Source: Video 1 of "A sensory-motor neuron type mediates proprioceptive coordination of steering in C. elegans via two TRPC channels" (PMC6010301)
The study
The authors ask how the nematode C. elegans senses its own bending and uses this to control head steering while it crawls. They compare wild-type worms with mutants in candidate mechanosensitive channel genes (TRP and DEG/ENaC families), and also use calcium imaging, optogenetics and laser ablation of neurons.

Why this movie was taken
It is the wild-type reference for the locomotion assay, against which mutant animals are compared. It shows one unoperated wild-type animal, moving freely on an NGM agar plate. According to the methods, behaviour was recorded with well-fed young adult hermaphrodites on a thin lawn of E. coli OP50, under a Leica M205FA stereomicroscope. There is no fluorescent marker; colours are only from the illumination. Single panel with black borders; a "Wild-type" label is visible in the last frame. The red clock at top right reads 00:00:22 in the first frame and 00:00:50 in the last, taken as seconds. No scale bar; dorsal and ventral sides are not marked.

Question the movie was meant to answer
How does a wild-type worm move across the plate, what shape do its body and track take, and what is the overall course of its path?

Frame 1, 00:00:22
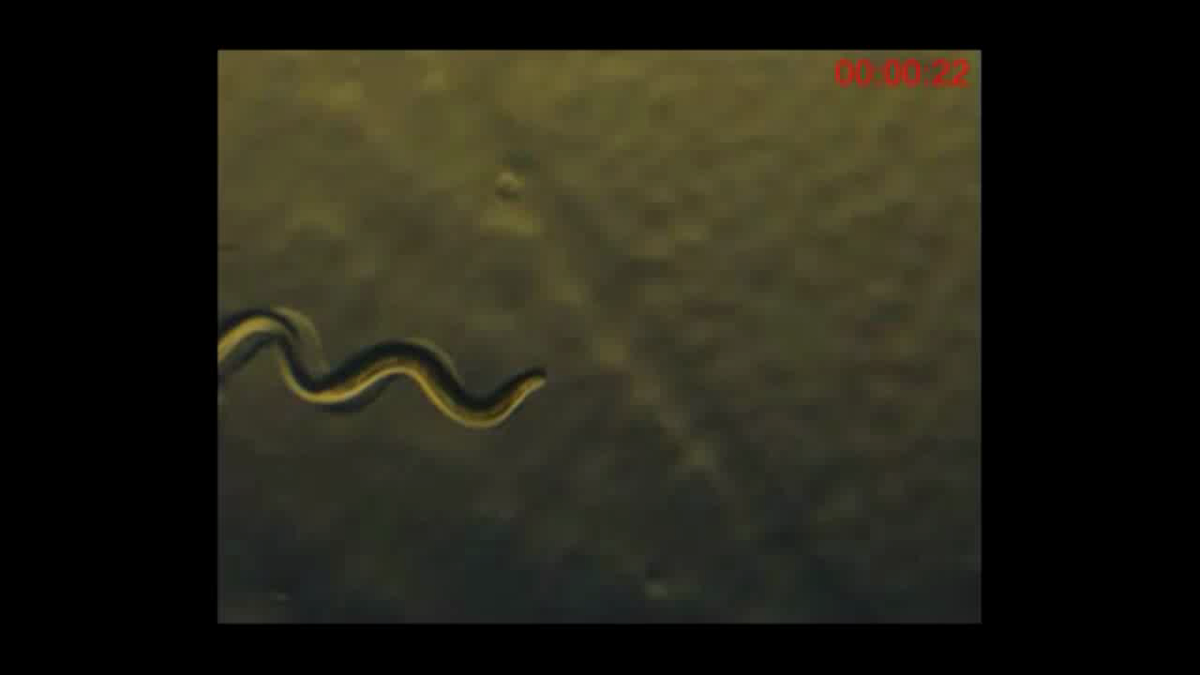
The system is a crawling *C. elegans* hermaphrodite, whose body-wall muscles work against a pressurised, cuticle-covered body. The worm lies on its side, so its bends are dorsoventral. In forward crawling, as known from other work, cholinergic B-type motor neurons contract muscle on one side while GABAergic D-type neurons relax the opposite side. Bends start near the head and travel tailward, pushing against the groove the body presses into the agar to give thrust. Head motor neurons, including SMD and RMD, bend the head and help set the heading. Bending also feeds back on the circuit through proprioception, and the study asks which mechanosensitive channels sense it in head steering. This unoperated wild-type animal shows the intact behaviour against which mutants are judged.

The worm now holds a regular travelling-wave posture: about one and a half waves of smooth, alternating bends, with no coil or sharp turn. The thicker, darker body ends near the second trough back; the paler doubled curves behind it are probably the groove it has left. If so, the exposed blunt end in front is the head. It slants out of the last bend, as if swinging toward the opposite side. One frame cannot establish direction of travel, and dorsal and ventral bends cannot be distinguished.

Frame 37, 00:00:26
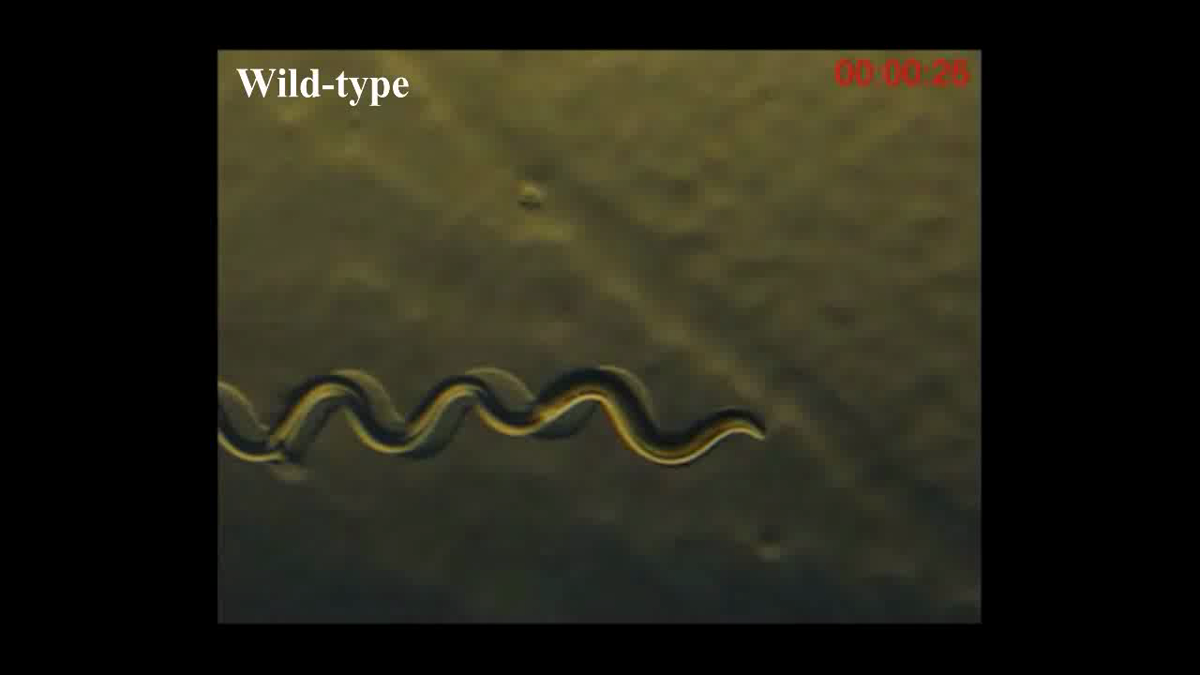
The worm is crawling forward, led by the end I had tentatively called the head. The tip noses over within the first second, swings fully across to the other side by clock 24, climbs back, and is curling over again at clock 26. One full head cycle therefore takes just under three seconds. Each swing becomes the next body bend. Earlier bends stay nearly in place on the agar while the body slides through them, so in the worm's own frame the wave runs headward to tailward. The slip is modest: a new bend drifts back by up to about a fifth of a wave as the body passes through it.

The curves trailing behind the tail are the worm's groove; the animal itself spans about one and a half waves.

The plate was repositioned early on, but relative to its track the worm gains roughly three-quarters of a body length or a little more, without reversing. Alternating head motor neuron activity probably drives the swings, with proprioception helping to end each bend and pass it to the next segment. Evenly spaced bends on both sides keep the course nearly straight.

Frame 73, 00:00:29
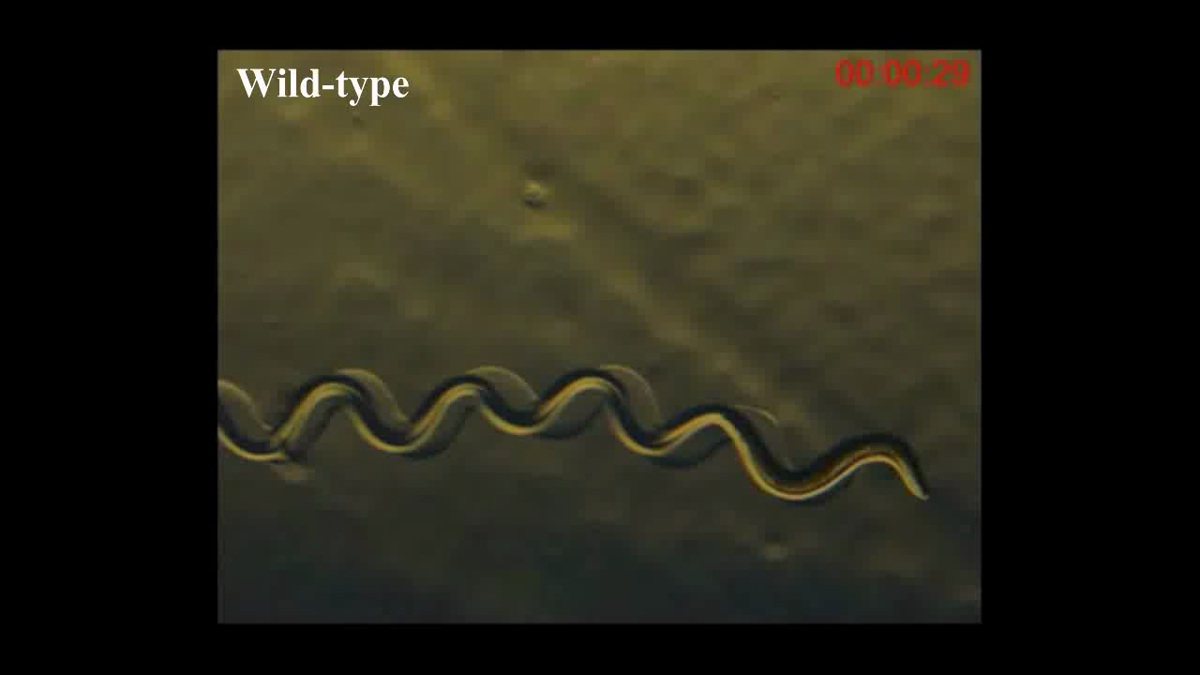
The worm keeps crawling forward, but its course now veers gently toward one side. The head curls deeply to that side just after clock 26, sweeps fully to the other side by clock 28, and is curling back by 29. Each swing becomes a bend inherited by the body behind it. The first swing is followed by a longer slanted stretch, so the next pair of bends is offset from the earlier track axis. The worm advances about 1.3 waves, roughly four-fifths of its length, without a pause or reversal. The neck muscles are probably driven slightly harder or longer on that side, tilting the heading while the rhythm continues.

One head cycle again takes about 2.8 seconds. The bends drift backward by roughly an eighth to a fifth of a wave, leaving thin arcs of old groove ahead of each crest. The agar therefore yields a little, but thrust remains efficient.

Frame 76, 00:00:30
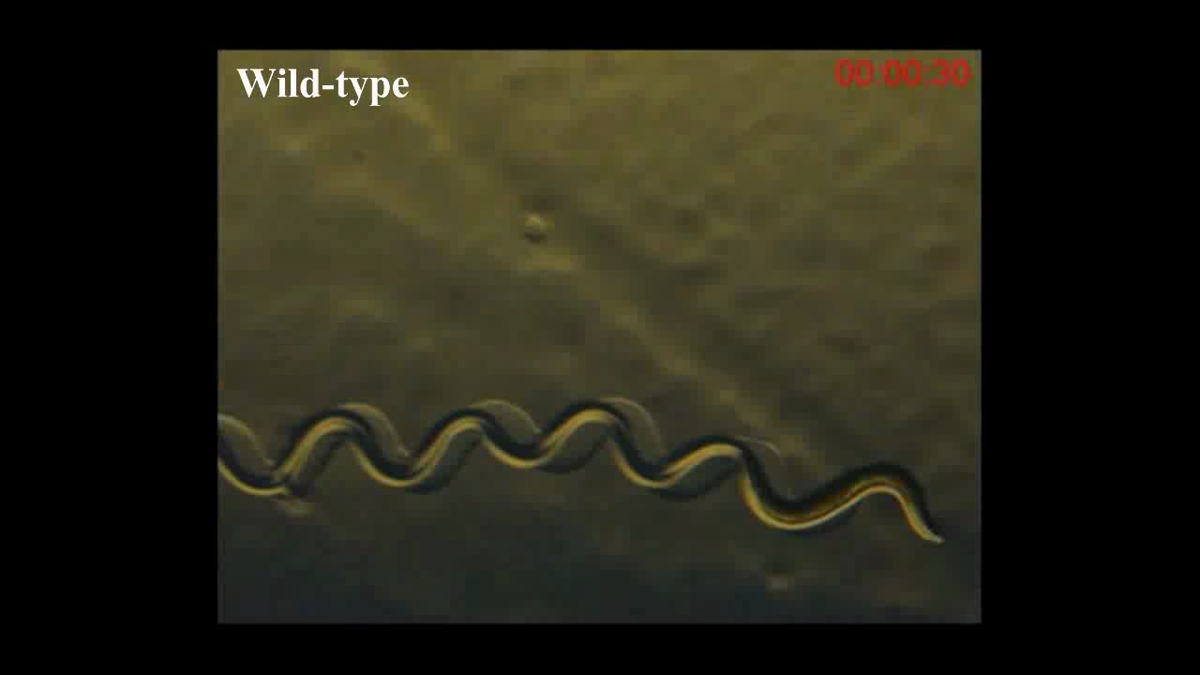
The worm has begun to end the head bend it was making, handing it on to the neck and starting the opposite swing. The head pushes a little further along its curled direction, then the very tip flattens, so the front now has a slight S shape while the bend it made sits behind it at the neck. Head motor neurons on the other side are probably taking over here, perhaps helped by stretch feedback from the bent neck. One such turnaround cannot separate proprioceptive feedback from an intrinsic rhythm.

After allowing for a shift of the plate, the worm gains less than a tenth of its length, in well under a second. Its bends barely move on the agar, and the tail slides over its crest and down the next flank, leaving empty groove behind.

The body now spans about one and a third waves. The bends just behind the head are spaced wider than those in the old groove, so the number of waves on the body varies as long and short bends pass along it. The gentle veer continues.

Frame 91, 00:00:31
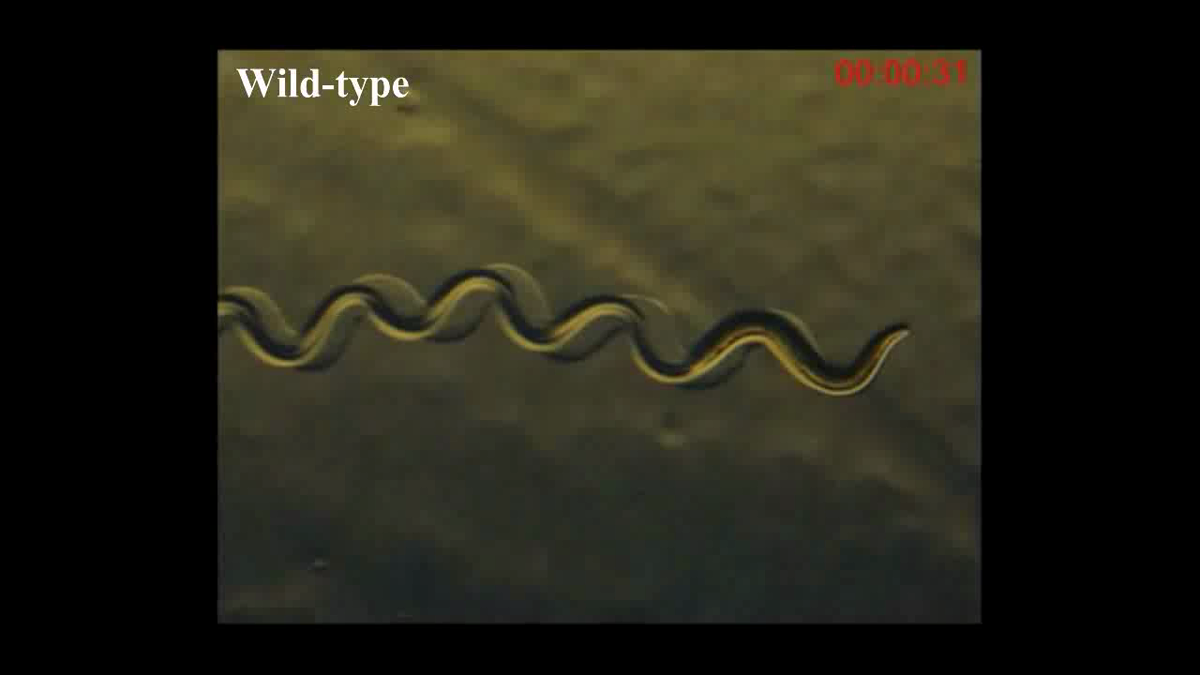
The worm completes the head reversal that was just starting, taking the head across the track axis and up the opposite side in a little over one second. The tip first levels out, then lifts, while the deep bend it leaves settles into the neck. Opposing neck muscles have probably taken over as that bend was passed on. By the end the very tip is levelling again, perhaps an early sign of the next switch. A half-swing of this length fits a cycle of just under three seconds.

The body advances by about a third of its length without pausing, and the tail slides down its flank into the next trough. The mid-body crest drifts back by less than a tenth of a wave over this interval, but the thin arc of old groove ahead of it widens, so the modest slip persists.

This full counter-swing places the new trough nearly level with the last, so the veer I said was continuing is easing. Balanced head bends would straighten the heading this way, though one swing cannot show whether proprioception corrected it.

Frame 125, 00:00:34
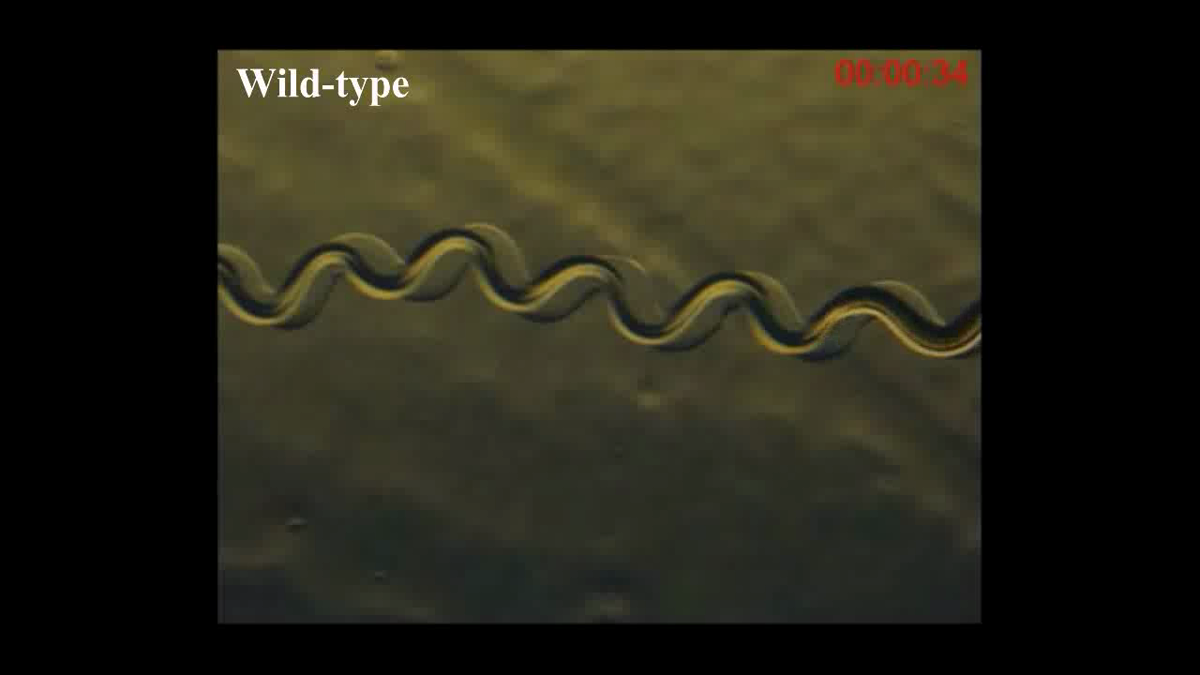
The worm keeps crawling forward, and the levelling of the head tip noted last time proves to be the start of a new swing: within about a second the head arches over and sweeps down the other side. The opposing neck muscles have probably taken over again, and the body behind inherits that arch as its next bend. The head leaves view by about clock 33, but the body rising out of the following trough shows that another counter-bend has formed, so the alternation has continued unbroken.

After allowing for a plate shift, the tail advances slightly more than one wave, roughly three-quarters of a body length, without reversing, and leaves empty groove behind. The latest bends again drift back by about a fifth of a wave, so slip stays modest.

The new arch is slightly shallower than earlier ones, yet wave spacing stays regular and the last two troughs are nearly level, so the veer has largely ended. Such bend-to-bend variation is probably normal steering; it does not identify proprioceptive correction.

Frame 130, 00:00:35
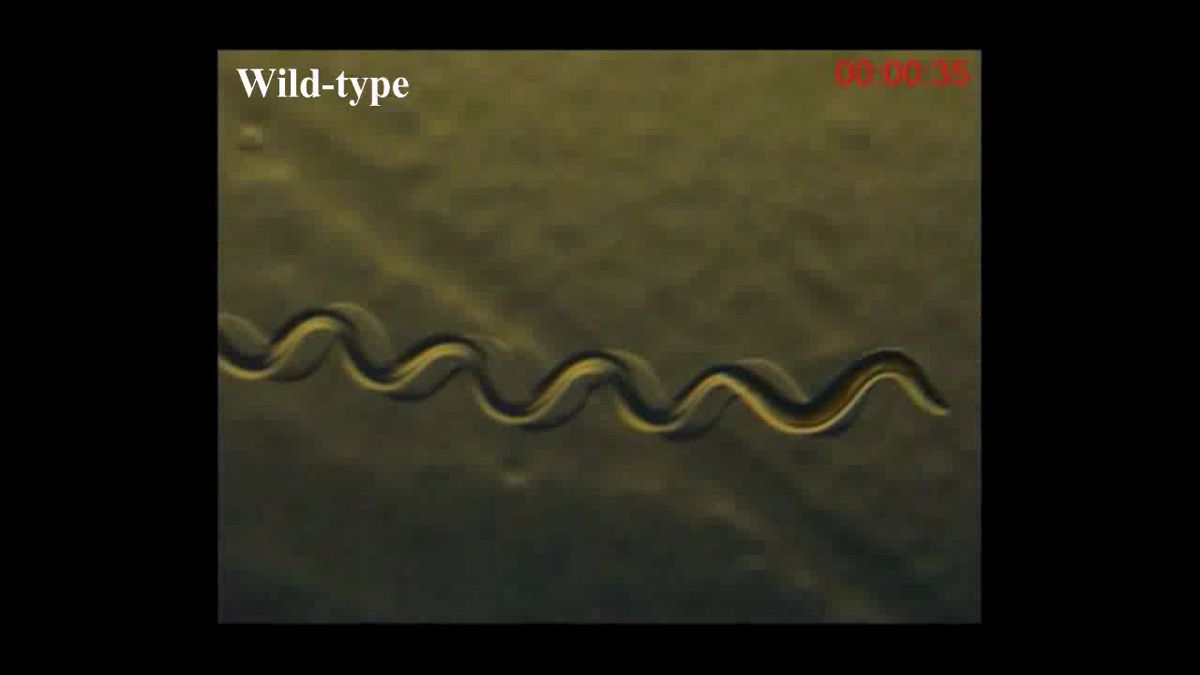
The worm is still crawling forward on an unbroken rhythm, and the whole animal is now in view because the plate was moved back under the lens. The counter-bend I had inferred off-screen is confirmed: behind the head lies a full arch toward one side, and the head has already swung past it and points down across the track axis. The opposing neck muscles have therefore probably taken over again, though the moment of reversal happened out of view.

Relative to its track, the tail gains between a tenth and a fifth of a body length, climbing from the trough to about the next crest, while the body's bends stay nearly fixed on the agar. With both ends visible, the body spans about 1.4 waves.

The newest arch lies slightly back toward the other side, ending the small veer. Proprioception may contribute, but ordinary bend-to-bend variation would look the same.

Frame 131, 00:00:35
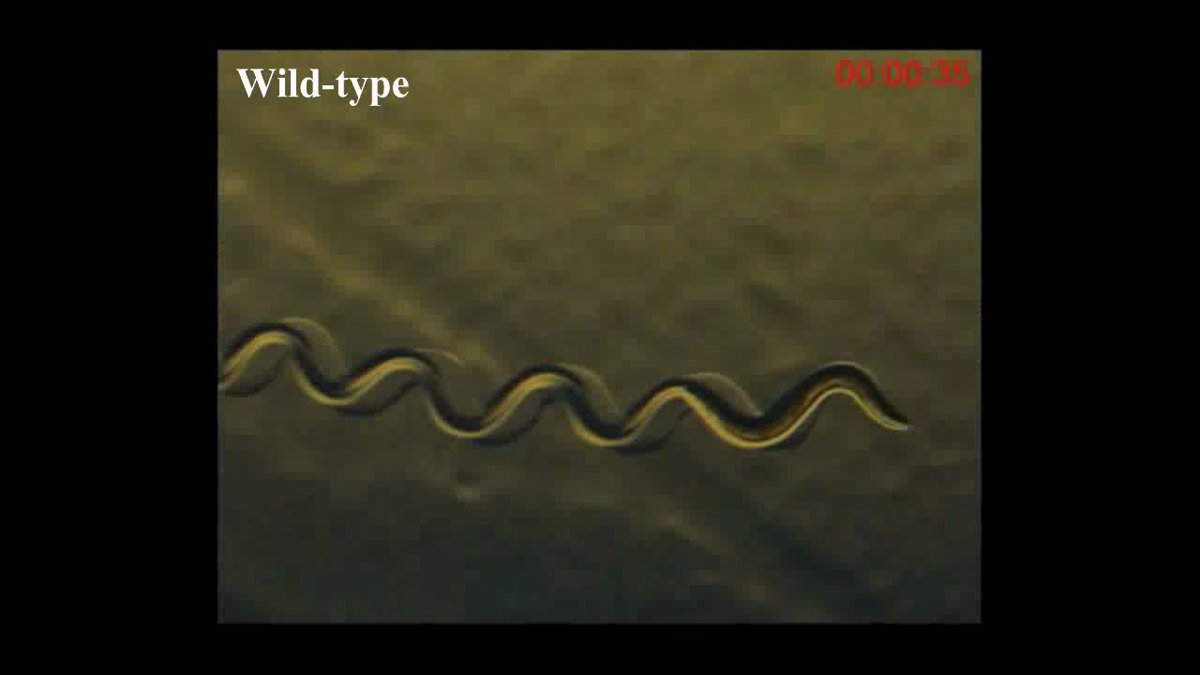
The worm continues its forward stroke with little change, as the head extends the swing it had already begun, down and away from the newest arch. Most of the apparent movement is the plate being shifted again, since the old groove and the surface marks move together with the animal. Measured against that groove, the head tip gains only about a twentieth of a body length within the same clock second, and the body bends stay almost fixed on the agar as it slides through them.

The very tip now looks slightly flatter than the neck behind it. This may be an early sign that the opposing head muscles are starting to take over, as in earlier turnarounds, but the change is too small to call a reversal of the swing.

The brief interval shows no pause, backing or new turn, so the rhythm continues. It is too short to add evidence for or against proprioceptive timing.

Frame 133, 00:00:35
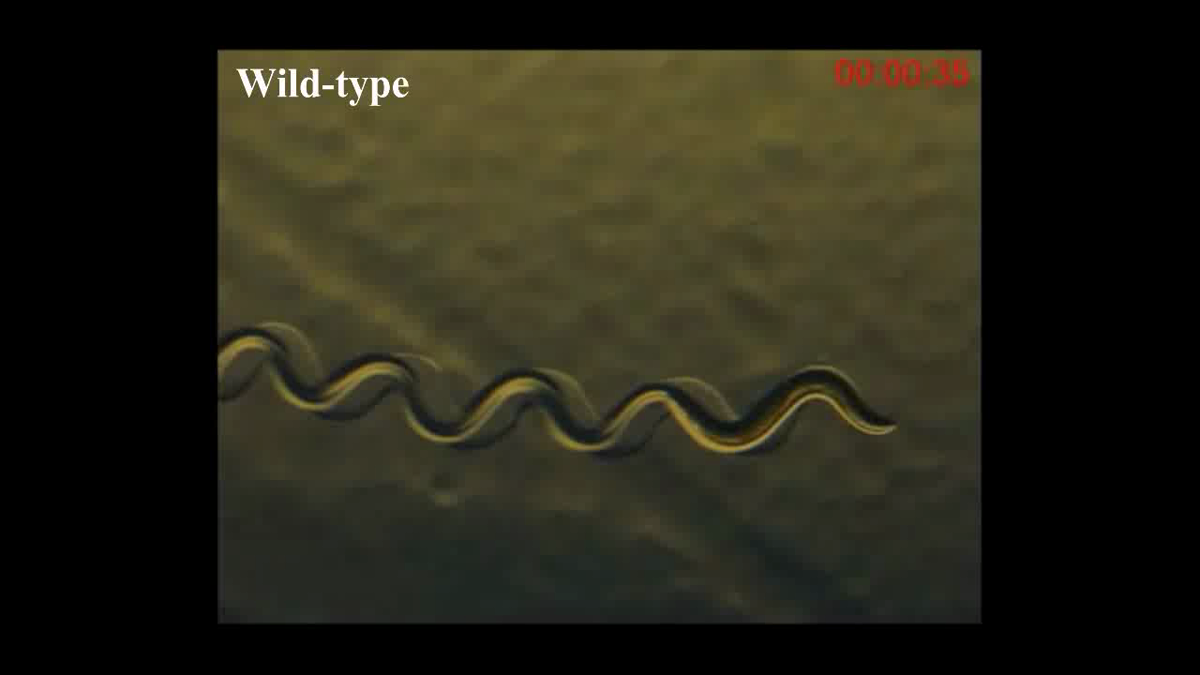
The worm is beginning to end this head swing. The slight flattening I was unsure about has developed into a shallow upward hook at the very tip, while the neck just behind still slants down from the newest arch. Relative to the agar, the tip has moved forward by only a few hundredths of a body length and risen slightly, rather than continuing down. Head muscles on the opposite side are therefore probably starting to shorten while the neck keeps the older bend, the same tip-first order seen at the turnaround near clock 30.

The body bends stay almost fixed on the agar once another plate shift is allowed for, so the rest of the animal slides forward without a pause or reversal. A tip-first turn fits either stretch feedback from the bent neck or an intrinsic head rhythm. The counter-swing has only begun, so its depth, and any effect on heading, cannot yet be judged.

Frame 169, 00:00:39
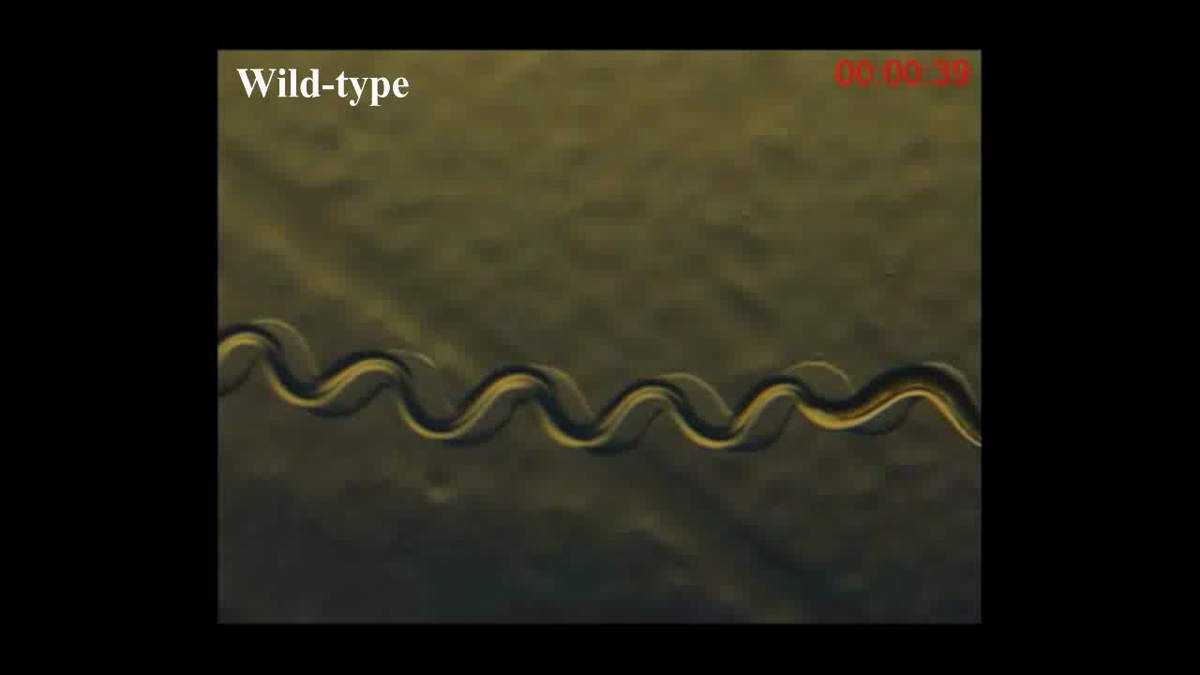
The worm completes the counter-swing begun at the tip, then reverses again, so the head rhythm runs on unbroken. The hook deepens sharply within about half a second. The head then straightens up the far flank, and its tip levels first before the head arches over and plunges down the other side by clock 37. The rise to the top of this swing takes a little over a second, so head muscles on alternate sides are probably taking over every one to one and a half seconds, in line with a cycle of just under three seconds. The body behind inherits the swings as a new trough and arch.

The tail gains about a full wave, roughly two-thirds of a body length, with no pause or reversal visible. The previous arch settles inside its original groove, drifting back about a fifth of a wave, so slip stays modest.

The new trough is shallower than the last and the new arch lies slightly farther to its side, so the course probably tilts gently away from the earlier veer. The head runs out of view late in clock 37, so its next reversal cannot be timed. This regularity shows the intact behaviour but does not separate proprioceptive from intrinsic timing.

